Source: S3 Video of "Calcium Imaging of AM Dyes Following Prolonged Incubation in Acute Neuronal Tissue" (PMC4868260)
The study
The authors load acute rodent brain slices and retinal wholemounts with calcium AM dyes, keep them in a controlled incubation chamber (the Braincubator, 16°C), and compare calcium signals imaged less than 4 h and more than 24 h after slicing.

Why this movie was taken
It is an example of the local stimulation test in an acute brain slice (300 µm thick) imaged more than 24 h after slicing. The text describes local KCl application as 30 mM for 1 s, given repeatedly; the times of application in this movie are not stated. Cells were loaded with Fura-2 AM or Fluo-4 AM; which dye, which species (rat or mouse) and which brain region are not stated for this file. Single panel in false colour; in the paper's figure, blue is low and red is high calcium, and the same scale is assumed here. Recordings were made at 0.3–3 Hz for 5–7 min at about 22°C; the exact frame interval is not given. No clock, scale bar or labels are visible in the frames seen.

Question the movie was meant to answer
Does calcium in the slice change over time with local KCl application, in which places, and how does any change evolve?

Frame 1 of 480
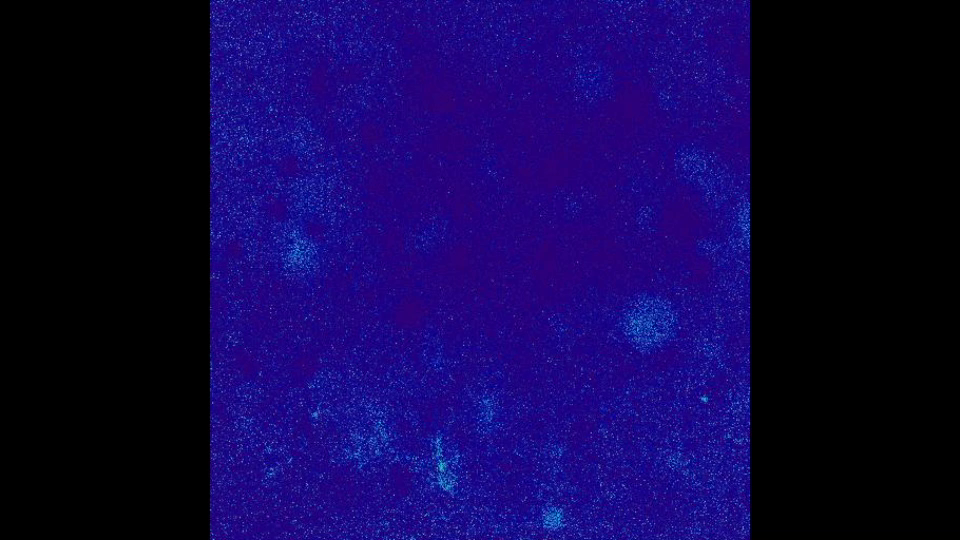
The slice is at rest, with most of its tissue at the low end of the calcium scale. Its working parts are neurons, glia and the mesh of their processes between the cell bodies. Cells take up the AM dye as an uncharged ester, and their own esterases cleave it into a trapped calcium indicator, so even this faint signal suggests that some cells kept intact membranes and working enzymes more than 24 h after slicing.

A few rounded bodies, probably somata, stand slightly above the surrounding neuropil; the largest and a narrow, elongated one with what may be a process are the clearest. Their higher signal could mean raised resting calcium or simply more dye, and one frame cannot separate these. Several small round patches are darker than the neuropil; they could be loaded cells with low resting calcium, unloaded cells or vessel profiles. In slices loaded with Fluo-4 AM, glia dominate the background and principal neurons rest at lower calcium than astroglia (PMC11727817), so a dark soma need not be an empty one. The fine speckle is detector noise, not calcium activity.

Healthy cells hold cytosolic calcium near 100 nM with pumps, exchangers and stores. Local KCl should shift the potassium equilibrium potential, depolarise membranes and open voltage-gated calcium channels in neurons; released transmitter could then recruit neighbours and astrocytes. The test is therefore whether these aged cells still have excitable membranes, and whether they can clear the calcium afterwards.

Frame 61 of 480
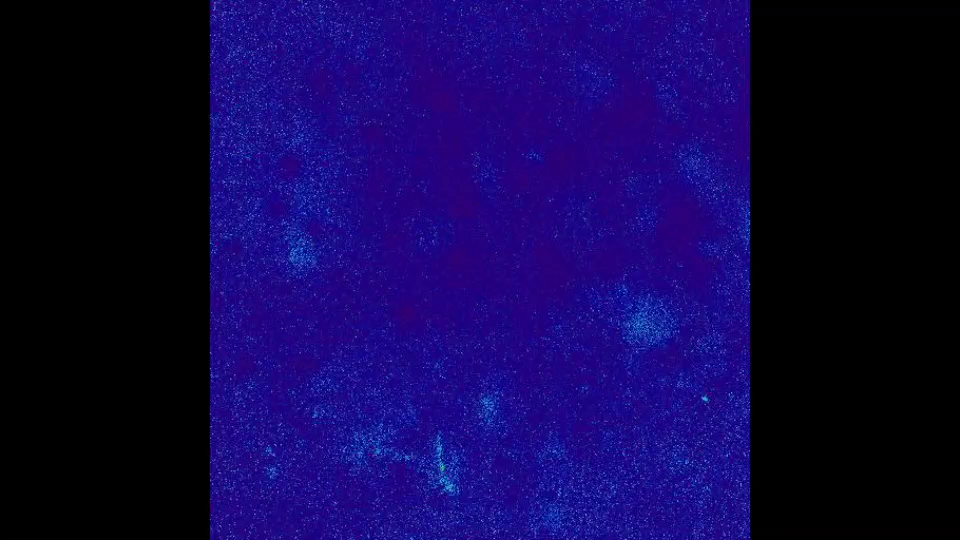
The slice stays at rest over this interval. No coordinated calcium rise spreads through the neuropil or across the cell bodies, so there is no sign yet of a KCl response.

One small soma at the lower edge of the tissue is the exception. Its calcium signal starts clearly raised and falls close to the neuropil level within the first ten to fifteen frames. It then rises again over about frames 42-48, to somewhat below its starting level, and falls once more. These are probably two spontaneous transients, each ended by plasma-membrane pumps, sodium–calcium exchange and uptake into the ER. Dye leak could dim a single cell but would not restore its signal, and a focus shift is unlikely because its neighbours stay level.

The largest rounded body and the elongated cell keep almost the same signal throughout. That steadiness fits heavy dye loading or a stable, raised resting calcium better than a brief transient. A fuzzy margin appearing beside the large body late on is too close to the flicker to call activity.

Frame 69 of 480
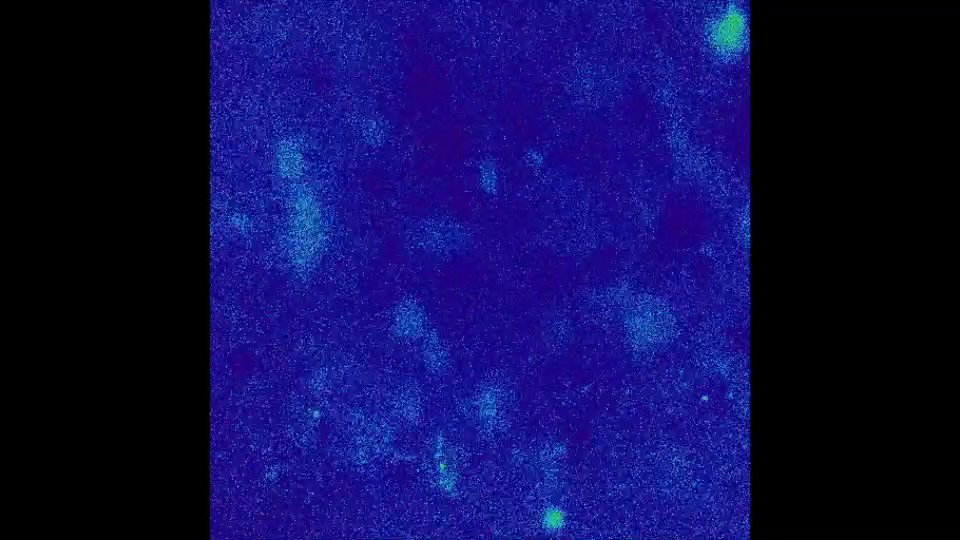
Many cells now raise their calcium almost together, the first coordinated response in this slice and probably the first KCl application, though its timing is not given. Nothing changes until two distant somata, one in the upper corner and one below the column, rise by frame 66. The column of cells joins at frame 67, and by frame 68 several scattered somata are up, with a weaker rise in the neuropil. The small lower-edge soma jumps only at frame 69, so its earlier falls did not reflect lost dye or excitability.

Starting in widely separated cells argues against a wave passed from neighbour to neighbour. A shared depolarisation opening voltage-gated calcium channels fits better, with staggered onsets set by potassium diffusion, excitability, or slower recruitment through transmitter and astrocyte stores. A focus shift is unlikely, because the large body and elongated cell hold their outlines and barely change; they may be unresponsive or damaged.

Several patches that were darker than the neuropil at rest are where signal now rises, the soma below the column among them, so some dark patches are loaded cells with low resting calcium.

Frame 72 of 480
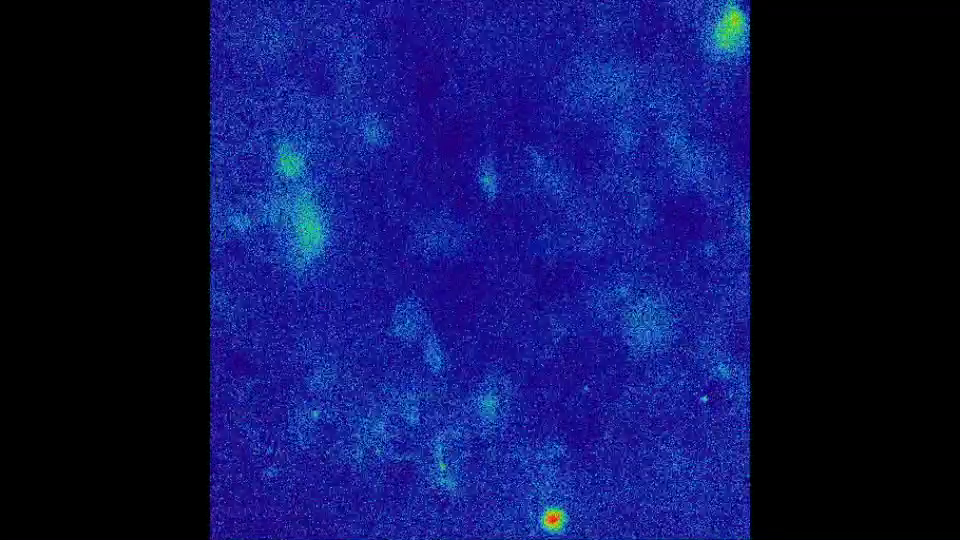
The response is still building: calcium entry and release outpace clearance in the strongest cells. The lower-edge soma, which joined last, climbs at every frame and now reaches the top of the scale. The cells of the column and the soma at the upper corner also rise steadily, but less. If the 480 frames span one 5–7 min recording, each lasts about 0.6–0.9 s, so three intervals are roughly 2–3 s and the rise may outlast a 1 s KCl puff. Lingering potassium, repeated firing or ER release could each sustain it. Peak height does not follow onset order, so cells probably differ in channel density, buffering, dye load or potassium exposure.

Diffuse signal also grows between the somata near the upper corner, probably from processes or out-of-focus cells responding later. One rounded dark patch there stays dark while its surroundings rise, so it may be a quiet loaded cell, a vessel or an unloaded cell. The large body rises no more than the neuropil around it.

One early responder behaves differently. The soma below the column, among the first two to rise, dips by frames 70-71 and only begins to recover at 72. Its first brief transient was therefore partly cleared within a few frames, before any sustained rise. The other strong responders have not begun to recover.

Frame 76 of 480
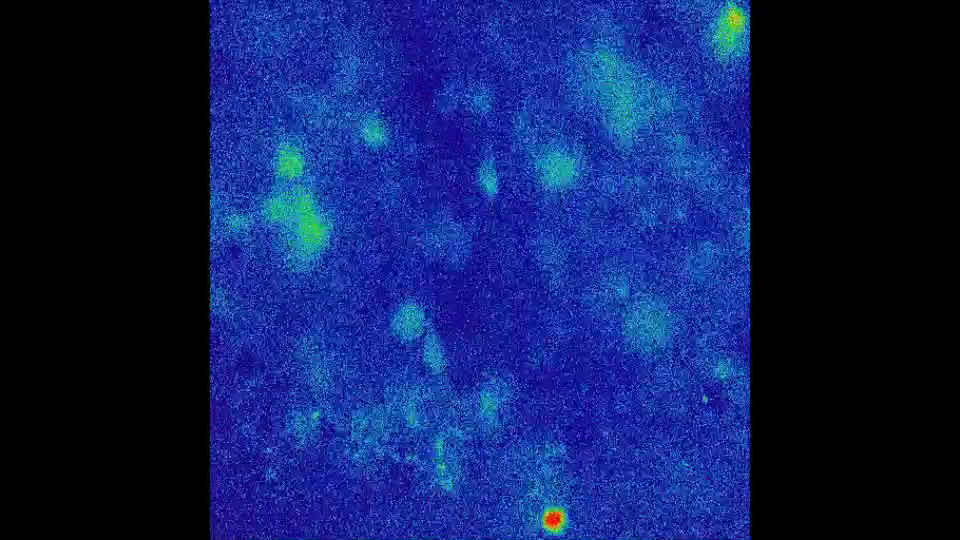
The response is now recruiting a second, slower group of cells while the upper-corner soma levels off and the column climbs more slowly. Beside the upper corner, the diffuse signal I put down to processes or out-of-focus cells gathers into a rounded soma and a larger body tapering at one end. Both climb at each frame and steepest after frame 74. The taper could be a soma with a thick dendrite, or overlapping blurred cells. Other scattered somata brighten too, the soma below the column climbs again after its dip, and a further part of the column fills in.

Such late, gradual onsets fit potassium reaching deeper cells slowly, or transmitter driving store release in astrocytes; without a cell marker, I cannot choose. The upper-corner soma changes little, suggesting entry and clearance are nearly balanced. The lower-edge soma sits at the top of the scale, which would hide any further rise.

The dark patch I suggested might be a vessel or unloaded cell largely fills in, so that reading is weaker, although scattered light could contribute.

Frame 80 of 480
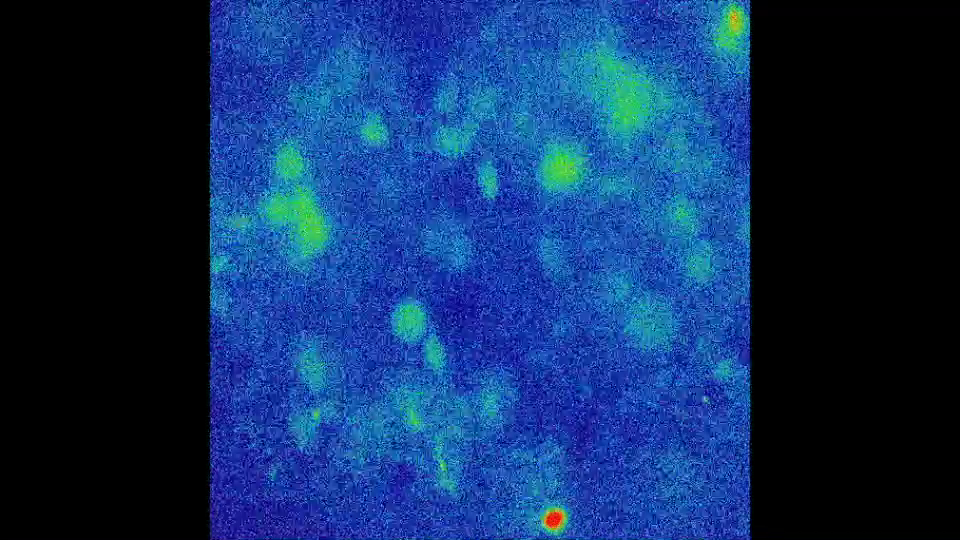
The response is now spreading through the slice's weaker cells and neuropil, with onsets still appearing 14 intervals after the first cells rose. If the file is one 5–7 min recording, that is roughly 9–12 s, too long for a 1 s puff acting alone. The rounded soma and tapered body near the upper corner climb at every frame and now match the column, which has levelled off. Two somata below them and one in the lower left emerge gradually, which fits potassium or transmitter slowly reaching deeper or more distant cells.

One soma in a small upper-central cluster behaves differently: barely visible at frame 79, it stands out at frame 80, while its neighbours creep upward. So sudden an onset suggests a threshold event, probably firing that opens calcium channels or regenerative store release.

The neuropil between somata rises broadly too, from processes or out-of-focus cells. A brighter lamp is unlikely, since the upper-corner soma rises only slightly. No strong responder clearly recovers during this interval; the column's plateau still suggests balanced entry and clearance.

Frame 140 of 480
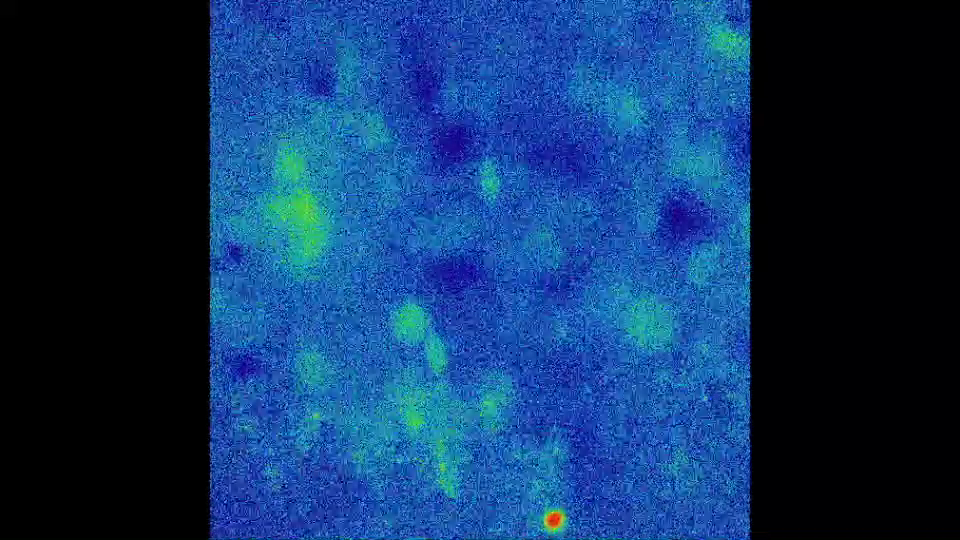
The response peaks across the slice and then recedes, with two kinds of recovery. Calcium signal is up through nearly all the neuropil by frame 90 and peaks near frame 96, probably because potassium and transmitter spread beyond the first cells. Most of the neuropil is half-risen within about seven frames, without a clear front sweeping across it, so nothing here specifically shows a spreading depolarisation. From about frame 100 the neuropil, column, paired cells and tapered body decline together and gradually, as expected if pumps, exchangers and ER now outpace entry. The neuropil is still about as raised as at frame 80.

Other cells drop abruptly: the rounded soma by frame 91, the sudden upper-central soma by 94, a lower-left cell by 97. Several then fire again while the neuropil is already falling. Between about frames 100 and 110 the upper-central soma, the cell just above it, the lower-left cell, one at the left edge and the rounded soma each rise for a few frames and fall back. A triangular cell at the right drops as they do so. These second transients show that cells kept their dye and excitability, so their darkness is probably low resting calcium restored by clearance, not dye lost through ruptured membranes. Staggered timing argues against a lamp or focus change.

The upper-corner soma fades from about frame 90. The lower-edge soma stays near the top of the scale, with only a slight decline late on.

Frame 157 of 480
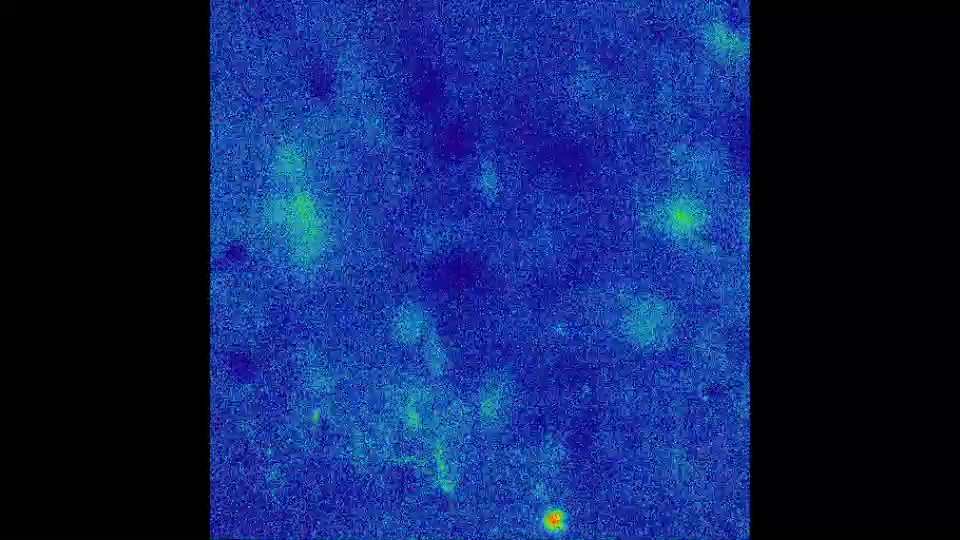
The slice keeps clearing calcium until one cell fires strongly again. Signal in the neuropil and most responding somata sinks gradually from frame 140, as pumps, exchangers and ER uptake continue to outpace entry; some bleaching could add to this. The lower-edge soma finally starts to recover: the part at the top of the scale shrinks, most clearly by frame 157. Its delay could reflect a larger load or weaker clearance.

A roughly triangular patch at the right of the tissue, darker than the neuropil through frame 154, jumps well above it at frame 155, peaks at 156 and is already falling at 157. This cell therefore holds dye, and its darkness was low resting calcium, as for the cells that fired twice near the peak. Just before it, around frames 152-154, a faint rise flickers near the rounded soma, too weak to interpret.

So abrupt a rise, from low to peak within about two frames, probably reflects firing and calcium-channel opening, or store release. Its neighbours keep falling, so it may be spontaneous, or the first responder to another KCl puff.

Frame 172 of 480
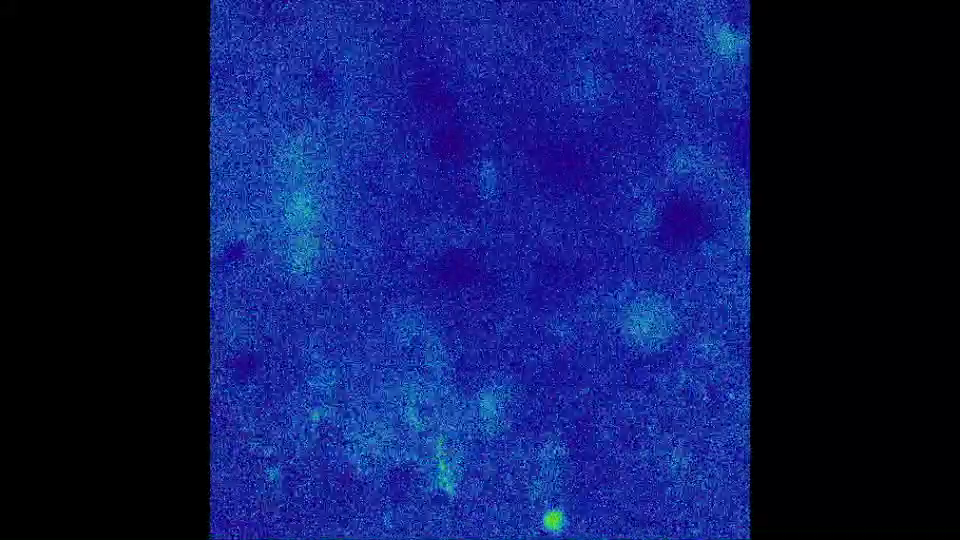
The slice keeps returning toward rest, and the cell that fired at the right proves to be an isolated event. Its calcium falls to about the neuropil level by frame 159 and below it by frame 160, then stays low. The whole transient lasts about five frames, roughly 3–4 s if the file is one 5–7 min recording. No other cell joins, so this was probably a spontaneous burst or brief store release, not the first response to another KCl puff. Because the cell was equally dark before it fired, its return fits rapid clearance, with pumps, exchangers and ER uptake restoring a low resting level. Sudden dye loss would look similar; only a second transient would rule it out.

The lower-edge soma recovers far more slowly, dropping steadily from near the top of the scale to mid-range, so it now clearly extrudes or stores more calcium than enters. The column fades gradually and the upper paired soma sinks almost into the neuropil. The large rounded body falls no more than the neuropil around it, and the neuropil is still well above its level before the response, which makes bleaching a weak explanation for these larger declines.

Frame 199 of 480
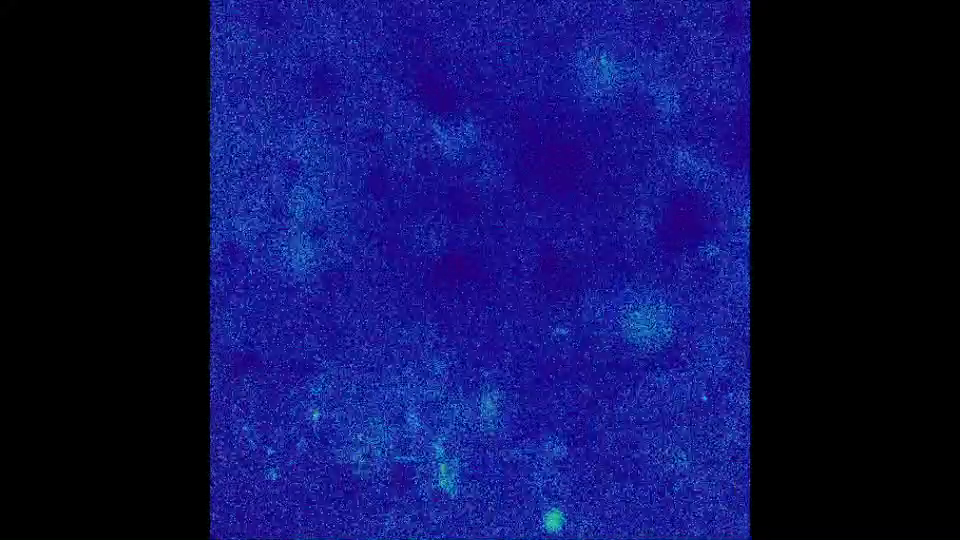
The slice is finishing its recovery from the first response as two cells briefly raise their calcium. The column fades steadily towards the neuropil, the upper-corner soma is lost in it by frame 199, and the lower-edge soma keeps falling but still stands out, so its clearance remains the slowest. The large rounded body and elongated cell dim only about as much as the neuropil around them, so their decline mostly follows that shared signal. The neuropil itself is still above its level before the response, so clearance is incomplete and bleaching cannot be dominant.

Against that decline, the sudden upper-central soma, dark since its two transients near the peak, rises above the neuropil from about frame 194, peaks near 197 and is falling by 199. A cell in the upper right rises at frames 196-197, with a weaker rise beside it. One cell fires from darkness for a third time, which again favours low resting calcium over lost dye. They may be early responders to another KCl puff, but with so few cells and no rise in the neuropil, spontaneous firing or store release fits equally well. Their near-coincidence could mean that they are connected, or be chance.

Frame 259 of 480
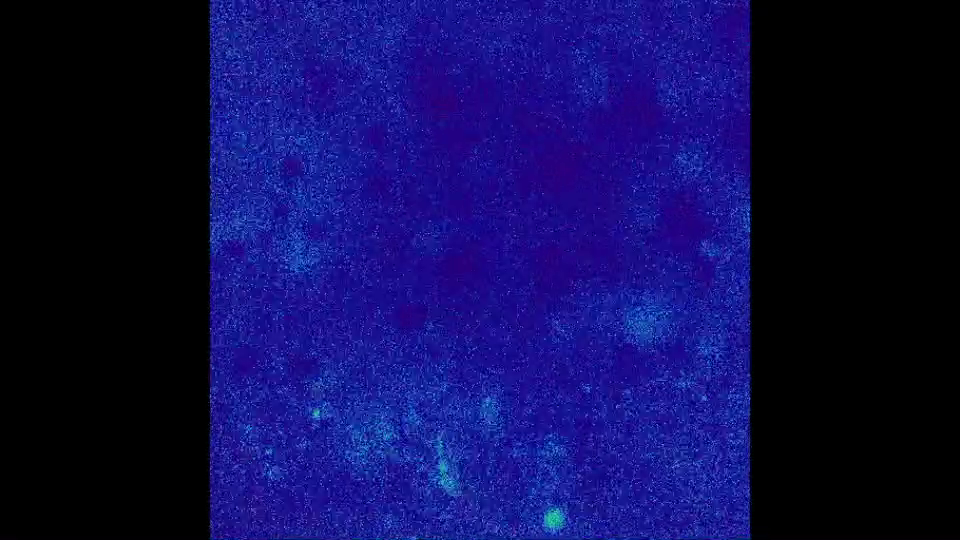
The slice settles back to rest, and the few cells that had raised their calcium do not recruit others. By frame 203 the upper-central soma is dark again and the upper-right cell has dropped nearly to the neuropil level, so the two events lasted about ten frames or less, some 5–9 s if the file is one 5–7 min recording. Both then stay low, with no coordinated rise through frame 259. That makes my suggestion of early responders to another KCl puff unlikely. Brief firing or store release, quickly cleared, fits better.

The lower-edge soma keeps clearing until about frames 219-225, then turns round and climbs in small steps, with partial falls between, to near its frame-199 level by frame 259. Its surroundings stay flat, so a focus shift is a weak explanation. Calcium entry or release has probably overtaken extrusion again in this cell alone, through renewed bursts of activity or an unstable resting level.

The large rounded body dims slowly, as does the upper-central neuropil. Continued clearance, bleaching or slow dye loss could all produce this. Even so, the neuropil settles above its level before the first response, by roughly a tenth of the peak rise on the colour scale, so some calcium load probably remains.

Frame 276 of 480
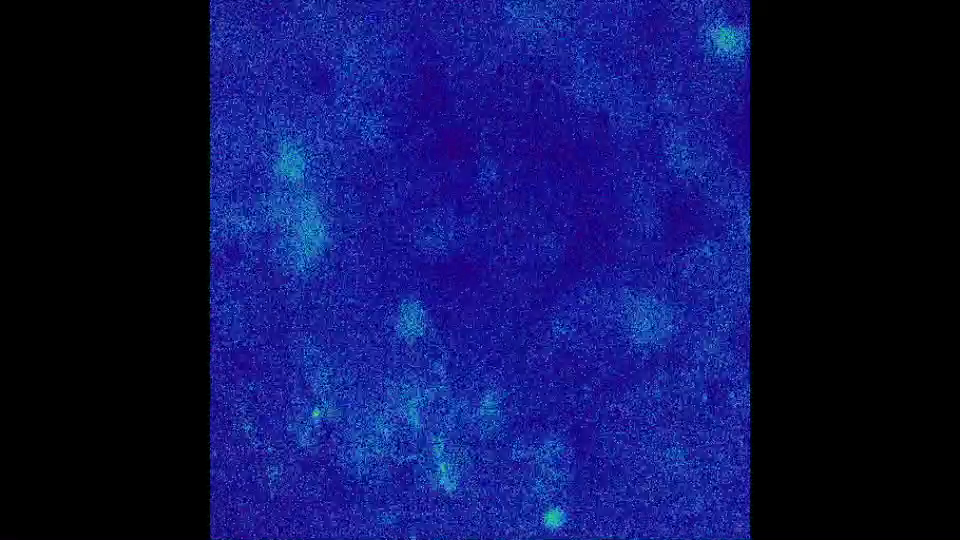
The slice mounts a second coordinated calcium response, probably to another KCl puff. It stays at rest through frame 273, apart from a faint, brief lightening of the triangular cell near frame 262. The soma below the column and the column's upper cell begin to rise at frame 274, and the soma in the upper right corner follows at 275. By frame 276 all stand well above the neuropil, which rises more weakly. Widely separated cells rising within two frames of each other again fit shared depolarisation and calcium-channel opening better than cell-to-cell spread. The same three sites led the first response, so the same cells are probably the most excitable or the most exposed to potassium.

The column and the cell below it held round patches darker than the neuropil until frame 273, and these have now filled in. These cells therefore kept their dye and excitability, and their darkness meant low resting calcium, which argues against membrane rupture for them.

The lower-edge soma has not risen; it also joined late the first time. The large body again barely changes. The elongated cell looks softer, so slight tissue movement or defocus is possible, but that would not readily turn scattered dark cells bright together.

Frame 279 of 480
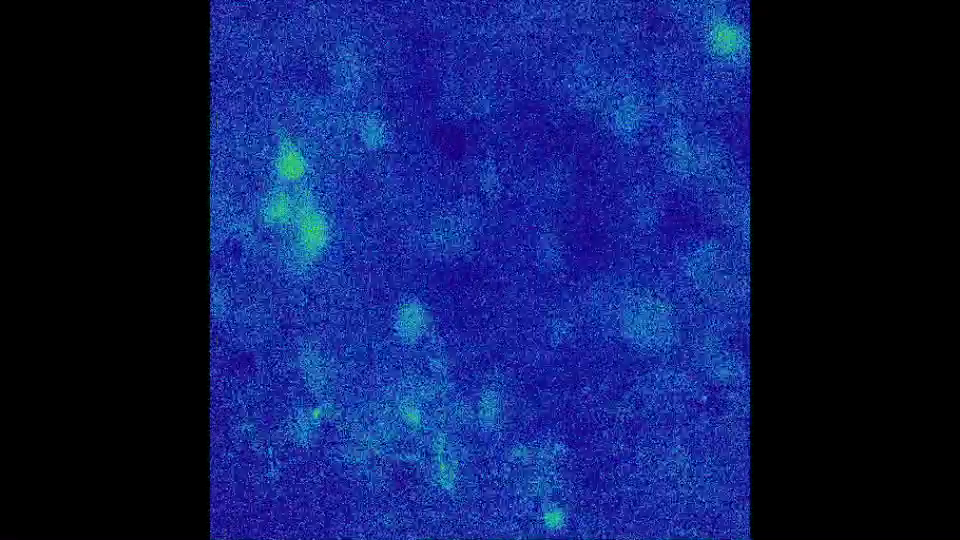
The second response is building as the first did: calcium entry and release still outpace clearance in the leading cells, and weaker cells are being recruited. The column climbs at each frame and resolves into at least three bodies, the lower-left one separating clearly only at frame 278. The upper-right-corner soma also rises, while the cell below the column gains less and nearly levels off by frame 278. Three intervals are about 2–3 s if the file is one 5–7 min recording, so again the rise may outlast a 1 s puff, through lingering potassium, repeated firing or store release.

A soma beside the column's upper end, another in the upper right and one in the lower middle emerge gradually, with a weak neuropil rise. Slower potassium arrival, weaker excitability or transmitter-driven astrocyte release could delay them.

The upper-central dark patch, where a soma fired alone near frame 197, stays dark while its surroundings rise, so that cell is quiet so far. The lower-edge soma, a strong responder before, remains level, perhaps because potassium has not reached it or its channels or stores have not recovered.

